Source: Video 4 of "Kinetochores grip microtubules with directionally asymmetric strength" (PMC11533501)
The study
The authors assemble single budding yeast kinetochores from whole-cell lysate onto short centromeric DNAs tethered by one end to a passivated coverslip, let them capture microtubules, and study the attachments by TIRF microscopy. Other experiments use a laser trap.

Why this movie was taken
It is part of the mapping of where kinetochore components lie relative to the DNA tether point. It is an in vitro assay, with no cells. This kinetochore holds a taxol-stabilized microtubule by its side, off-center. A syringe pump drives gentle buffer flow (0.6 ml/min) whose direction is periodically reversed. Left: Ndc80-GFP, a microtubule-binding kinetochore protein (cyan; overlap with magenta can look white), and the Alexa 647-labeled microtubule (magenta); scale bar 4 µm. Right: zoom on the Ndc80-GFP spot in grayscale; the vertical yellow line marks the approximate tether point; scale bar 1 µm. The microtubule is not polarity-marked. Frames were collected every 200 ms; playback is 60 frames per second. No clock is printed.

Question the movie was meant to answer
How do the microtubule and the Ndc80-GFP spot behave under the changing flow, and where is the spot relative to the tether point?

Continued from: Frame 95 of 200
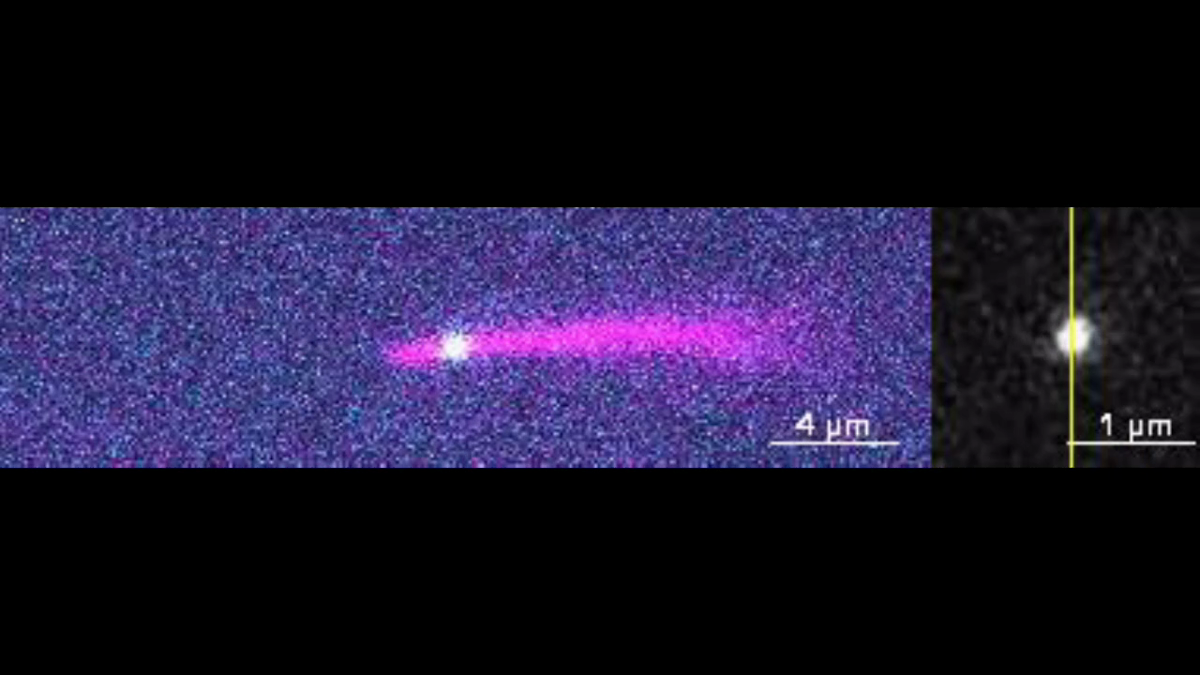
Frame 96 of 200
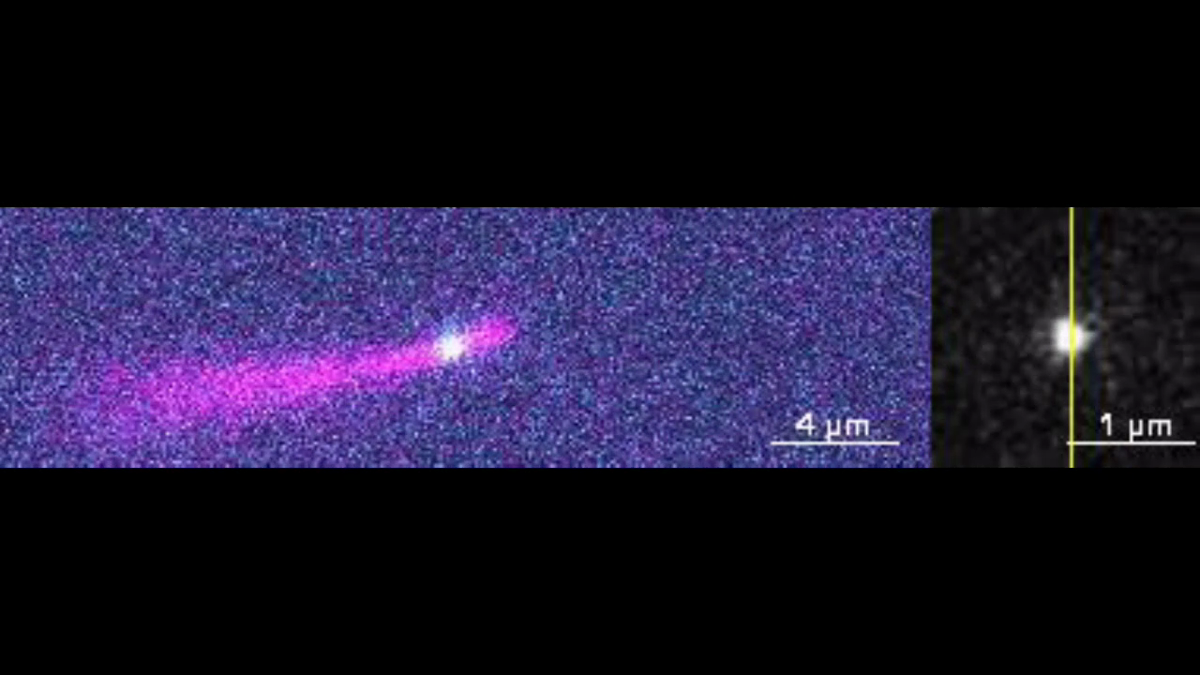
The flow has reversed a third time, and the kinetochore has let the microtubule swing round about its side attachment within 0.2 s. The unsteady tip in the last note was therefore probably the start of this reversal, not a thermal excursion.

The long arm now trails on the opposite side, tilted about 9° overall, while the short arm lies steeper, near 18°. This repeats the downstream bend of the previous flip and suggests that the filament is still aligning. Its outer part is broad and dim, probably from motion blur and lifting from the TIRF field. The path of the swing is not captured, but the remaining tilt hints that the arm passed on the side away from its earlier lean, or over the top.

Ndc80-GFP has moved roughly 40 nm across the tether mark, to about 25 nm on the new downstream side, as the DNA and linkers re-extend. About 2 µm of short arm persists after three reversals, which sliding would be unlikely to restore each time.

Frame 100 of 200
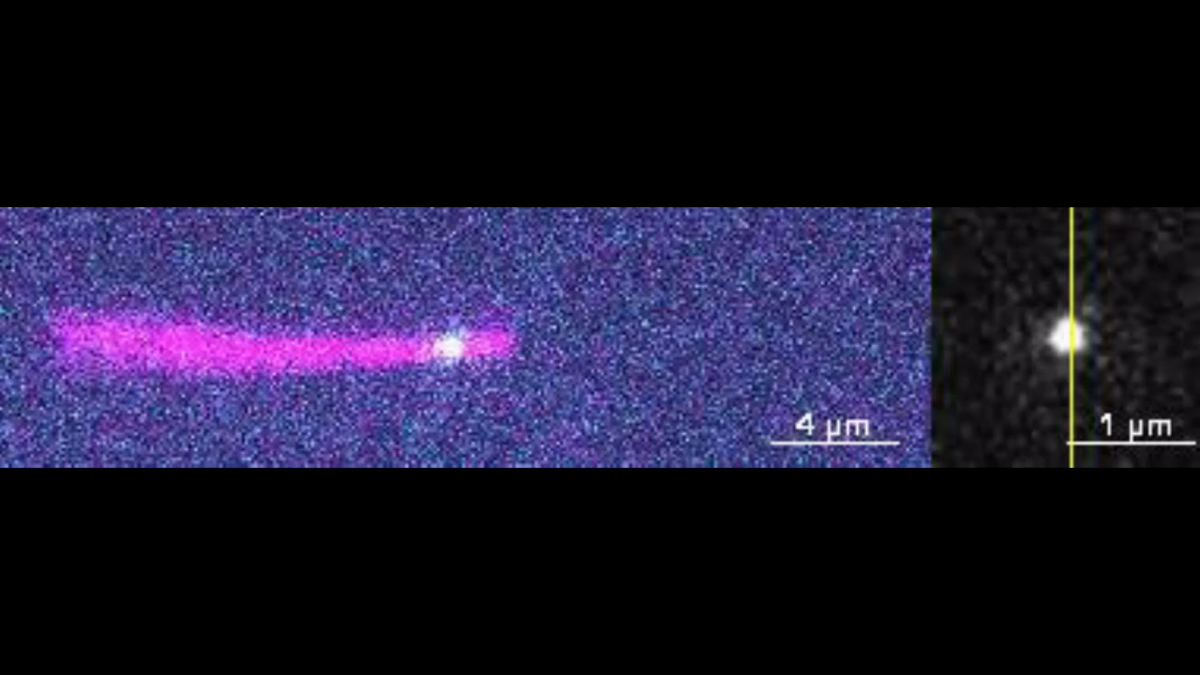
The kinetochore has let the microtubule finish its third flip and come back into line, still held by its side. The long arm's tilt fell from roughly 10° to 4-5° in the first 0.4 s, rebounded to about 6°, then crossed to about 2° on the other side within the last 0.2 s. Drag explains the overall return, but without inertia the arm should not overshoot, so thermal motion or uneven flow probably drove the crossing.

The outer arm brightened out to its tip by 0.4 s, restoring some 12.3 µm, probably as drag pulled it back into the TIRF field. Its distal part now bends and blurs toward the side it just moved to, while the lattice near Ndc80-GFP stays sharp and nearly level. The free end is apparently flexing more than the held region.

Ndc80-GFP remains about 2 µm from the short end and some 25-40 nm downstream of the tether mark, without a clear trend. The DNA and linkers had thus largely re-extended before alignment, as in the second flip.

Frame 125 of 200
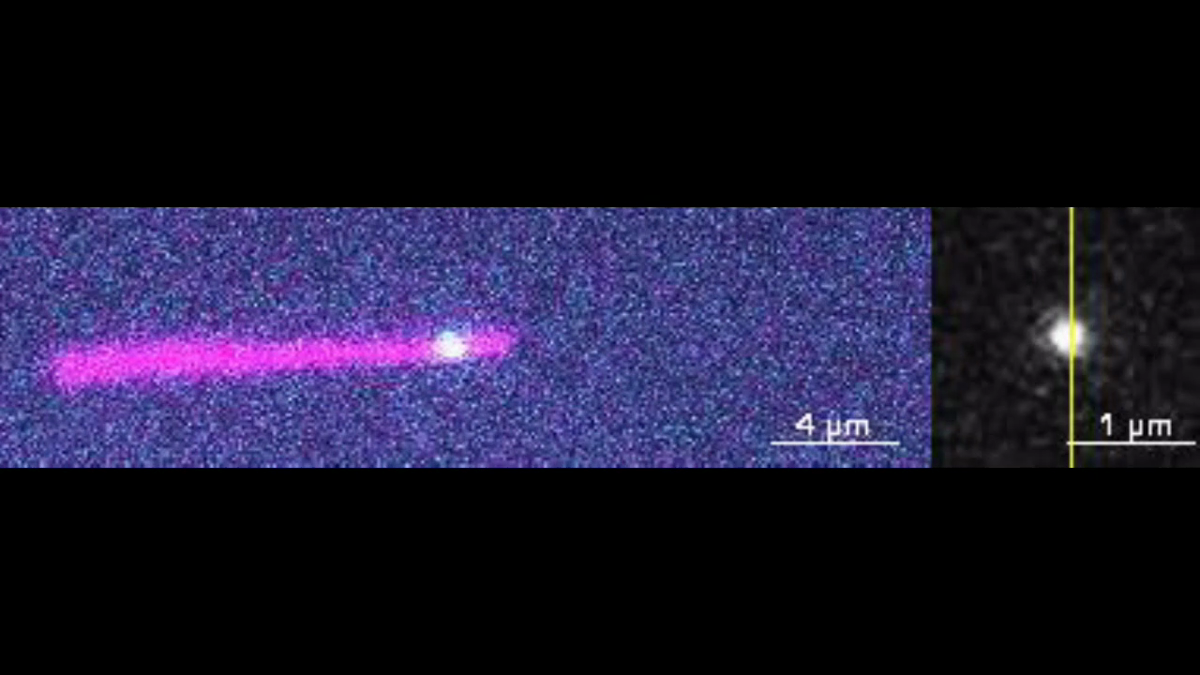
The kinetochore carries a steady pull through these 5 s, holding its site on the lattice while the microtubule wavers about a slightly oblique direction. The crossing I noted last was brief: within 0.8 s the long arm had swung back to its previous side at about 5°. It then stayed on that side, between roughly 1° and 4-5°. This fits drag steering a thermally agitated arm. The tip, still dim and broad early on, sharpened within the next 0.8 s, probably as the free end settled into the TIRF field.

The short arm often tips a few degrees more steeply than the long arm. The upstream end may be bent by drag, or the lattice may be slightly curved near the grip.

The arms remain about 12.5 and 2 µm, so sustained load causes no detectable sliding. Ndc80-GFP stays some 30-35 nm downstream of the tether mark, giving no sign of progressive stretch or recoil in the DNA and linkers.

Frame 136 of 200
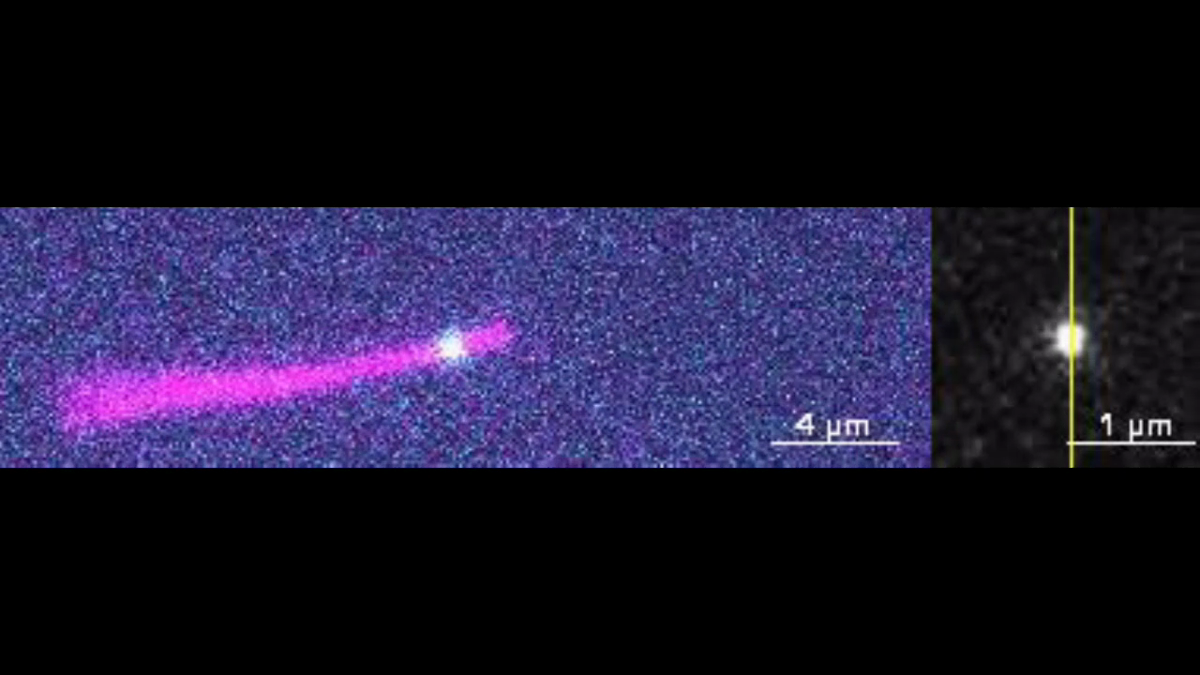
The pull on the kinetochore is probably easing as a fourth reversal begins, and the long arm is swinging away from the flow axis while its side attachment holds. For about 1.4 s the arm simply wavered, between roughly 4-5° and 1°. Then within 0.8 s it tilted to about 9°, on the side it already favored, and its outer few micrometers broadened. The short arm tipped the opposite way, to about 16°, so the lattice is both pivoting on the kinetochore and curving, with its distal part lying closer to the flow axis. The tip remains fairly bright, so it is probably waving more than lifting from the TIRF field.

Ndc80-GFP moved about 10 nm back in the last 0.4 s, but it still lies some 20 nm downstream of the tether mark. This is small, but slightly larger than its scatter under steady flow. It resembles the shifts just before the first two flips, as expected if the DNA and linkers recoil when drag falls; no such shift was measurable before the third. The short arm remains about 2 µm, so sliding is still undetectable.

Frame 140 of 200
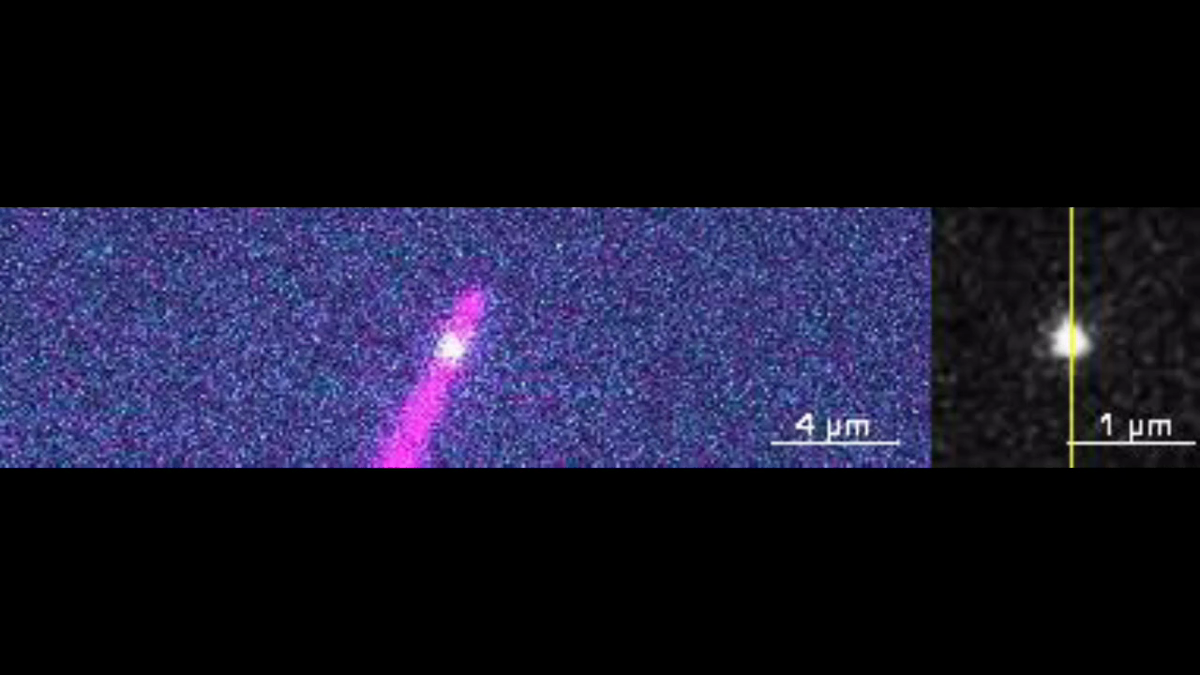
The kinetochore is again acting as a swivel as the fourth reversal takes hold, and this time the swing itself is caught in progress. The long arm tilted from about 9° to 13°, 22°, 32° and then roughly 65° in successive 0.2 s steps. Such acceleration is expected when reversed flow pushes a long arm back toward its pivot: turning drag is weak while the filament is nearly aligned and grows as it moves broadside. The flow's own ramp-up may contribute. The arm is swinging on the side it already favored. Its visible part stays bright, so it has remained largely within the TIRF field, but its outer portion has left the camera view and its full length cannot be checked.

The short arm turned in step, still about 2 µm long, and the earlier curve near Ndc80 has largely straightened. Along the flow axis, Ndc80-GFP is still about 20 nm on its former side of the tether mark. In the last 0.4 s it has also moved some 25 nm sideways, toward the swinging long arm. The DNA and linkers are therefore not simply slack: the spot is turning about the tether together with the lattice.

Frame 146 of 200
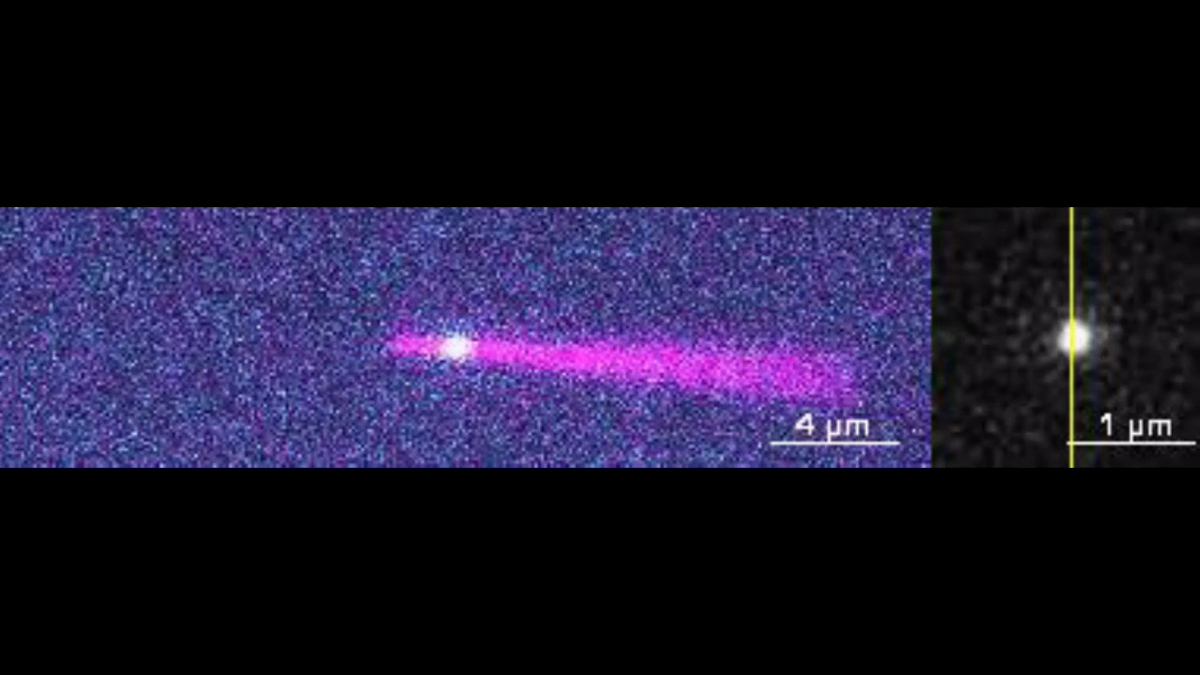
The kinetochore has let the microtubule complete its fourth flip, and this is the first one followed through its whole arc. The long arm swept through broadside on the side it already favored, turning about 25-30° per 0.2 s. It then slowed to steps of roughly 15°, 6° and 7°, and is now about 5° from the flow axis. Slowing near alignment mirrors the earlier acceleration. The whole arc fits a freely turning viscous lever in steady flow, with one rate of about 2.8 per second, so a flow ramp-up need not have contributed much.

With the arm fully in view again, it measures about 12.4 µm, with 2 µm beyond Ndc80-GFP, so the steep swing caused no detectable sliding. The broad tip probably reflects residual motion.

Ndc80-GFP swung round the tether with the arm. It was level with the mark along the flow as the arm passed broadside, still about 25 nm to the side where the arm lay. By the time the arm was about 33° from the axis, the spot was some 20-25 nm downstream and back in line, and it stayed there. The linkage thus stayed partly extended along the long arm, probably because drag on the arm kept pulling it. Alternatively, Ndc80-GFP may hold a fixed orientation on the lattice that turns with it.

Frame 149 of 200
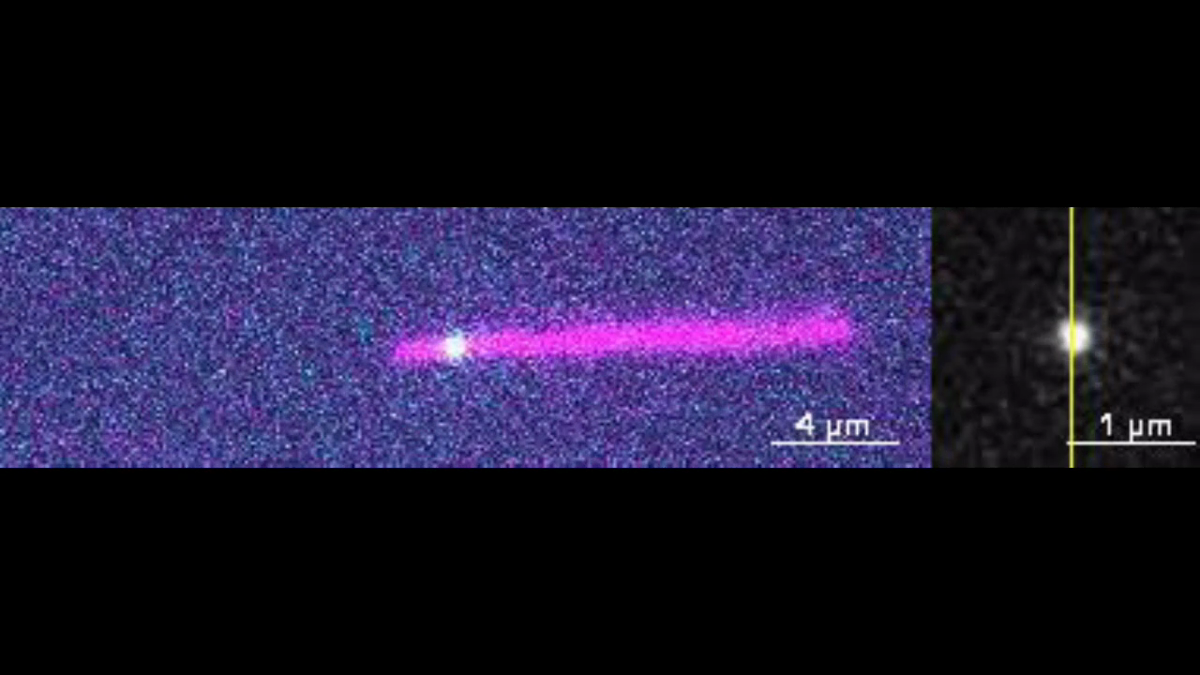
The kinetochore has let the microtubule come into line after its fourth flip, and drag and thermal motion now compete over the arm's direction. The long arm's tilt fell from about 4-5° to 2-3° in the first 0.2 s and paused there. In the last 0.2 s it jumped to about 3° on the other side. A pause followed by a 5-6° step does not look like smooth viscous relaxation, so a thermal kick or uneven flow probably drove the crossing. The short arm tipped the opposite way, as expected for a lever turning about Ndc80.

The outer arm has sharpened and brightened, supporting the reading that its earlier breadth was residual motion, perhaps with some lifting from the TIRF field.

The arms remain about 12.4 and 2 µm, so the side attachment shows no detectable sliding. Ndc80-GFP stays roughly 20-25 nm downstream of the tether mark throughout, so these last few degrees of swiveling made no measurable change in the extension of the DNA and linkers.

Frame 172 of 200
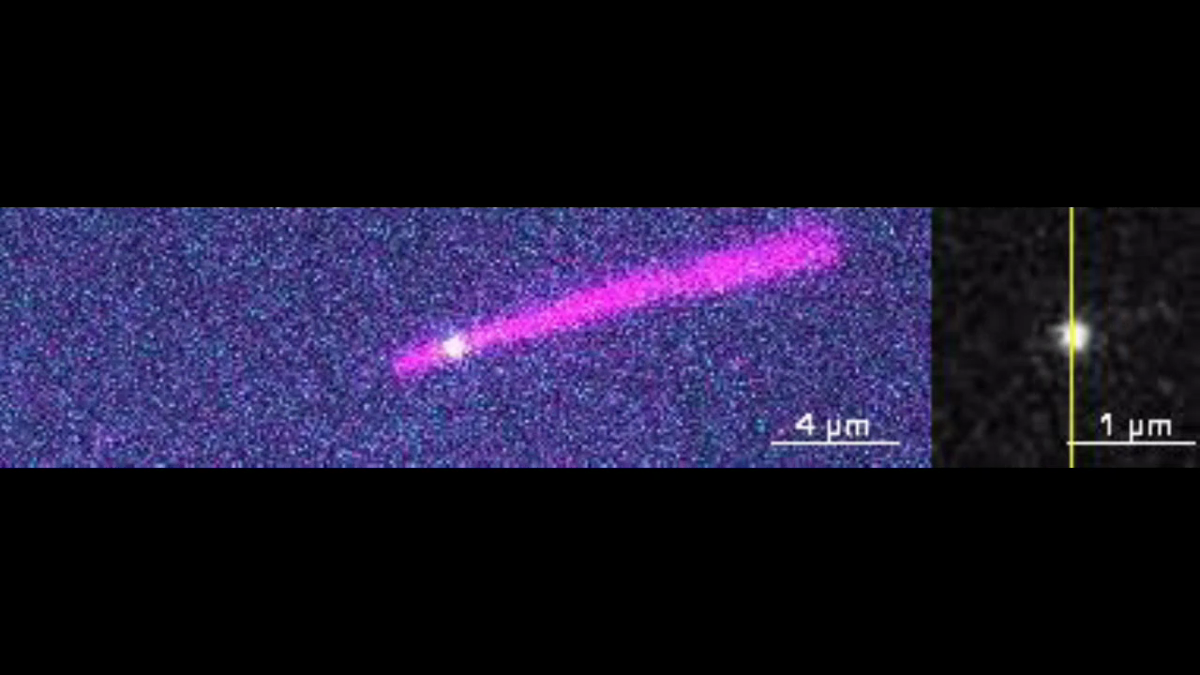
The kinetochore held a steady load for about 3.8 s, and now its microtubule is swinging away from the flow axis while the side attachment holds. The long arm stayed on the side it had just crossed to, mostly at about 2-3°, so that crossing was not a brief excursion. Its tilt reached about 4° and then, within 0.8 s, about 15°. This exceeds the tilts seen under steady flow and probably marks a fifth reversal: the last interval in this flow direction also ended after about 6.6 s. The short arm turned with it, to about 17-22°, so the lattice pivots while bending slightly. The tip is somewhat broad but bright, so the arm is mostly within the TIRF field.

Ndc80-GFP stayed some 25 nm downstream of the tether mark, then drew back about 10 nm in the last 0.4 s. This is small but exceeds its steady scatter, and it fits DNA and linkers recoiling as drag falls. The arms remain about 12.5 and 2 µm, with no detectable sliding.

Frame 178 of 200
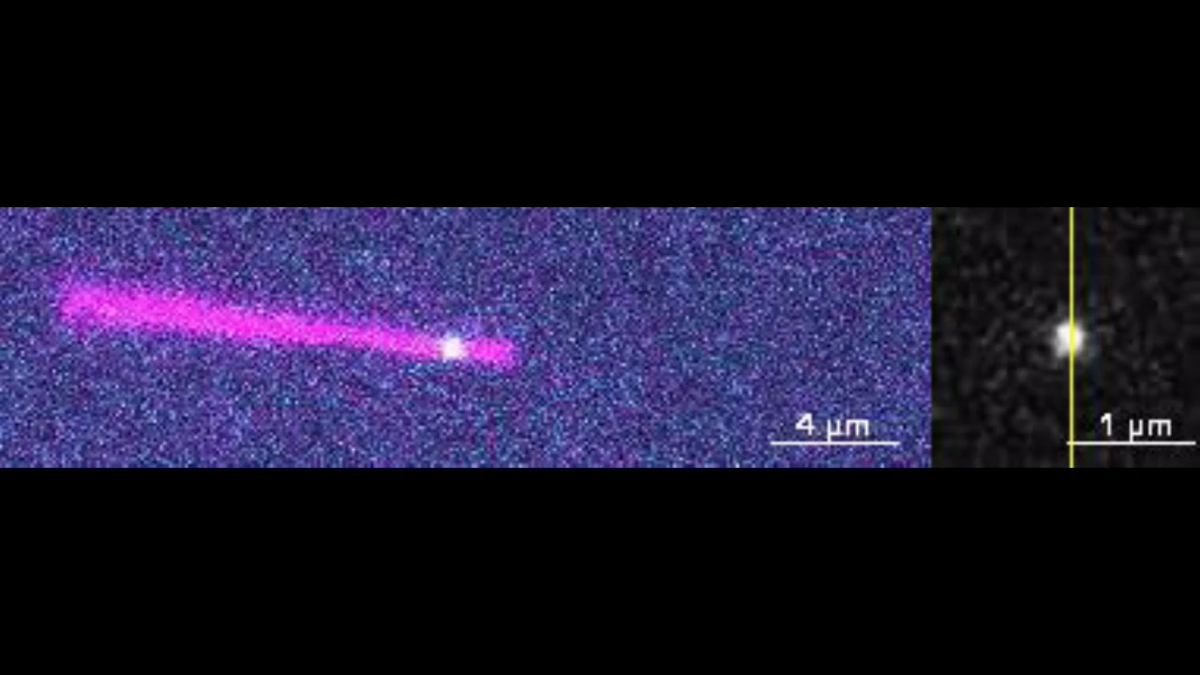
The flow has reversed a fifth time, as the tilt and apparent recoil in the last note suggested, and the kinetochore has let the microtubule swing round while keeping its side grip. Within 0.2 s the long arm smeared into a faint fan on the side it was leaning toward. By 0.4 s it pointed the opposite way, having turned roughly 120° in one frame interval, much faster than the fourth flip. It had probably lifted from the TIRF field into faster flow farther from the glass.

Alignment was uneven: the tilt lingered near 22-26° for about 0.4 s, then fell to 12° and 7°. This pause may reflect thermal motion, out-of-plane tilt or brief surface contact. The outer arm's dimming and return during it favors out-of-plane movement.

Ndc80-GFP crossed to about 30 nm on the new downstream side during the flip and stayed there, so the DNA and linkers re-extended before alignment. Arms of about 12.2 and 2 µm again show no detectable sliding.

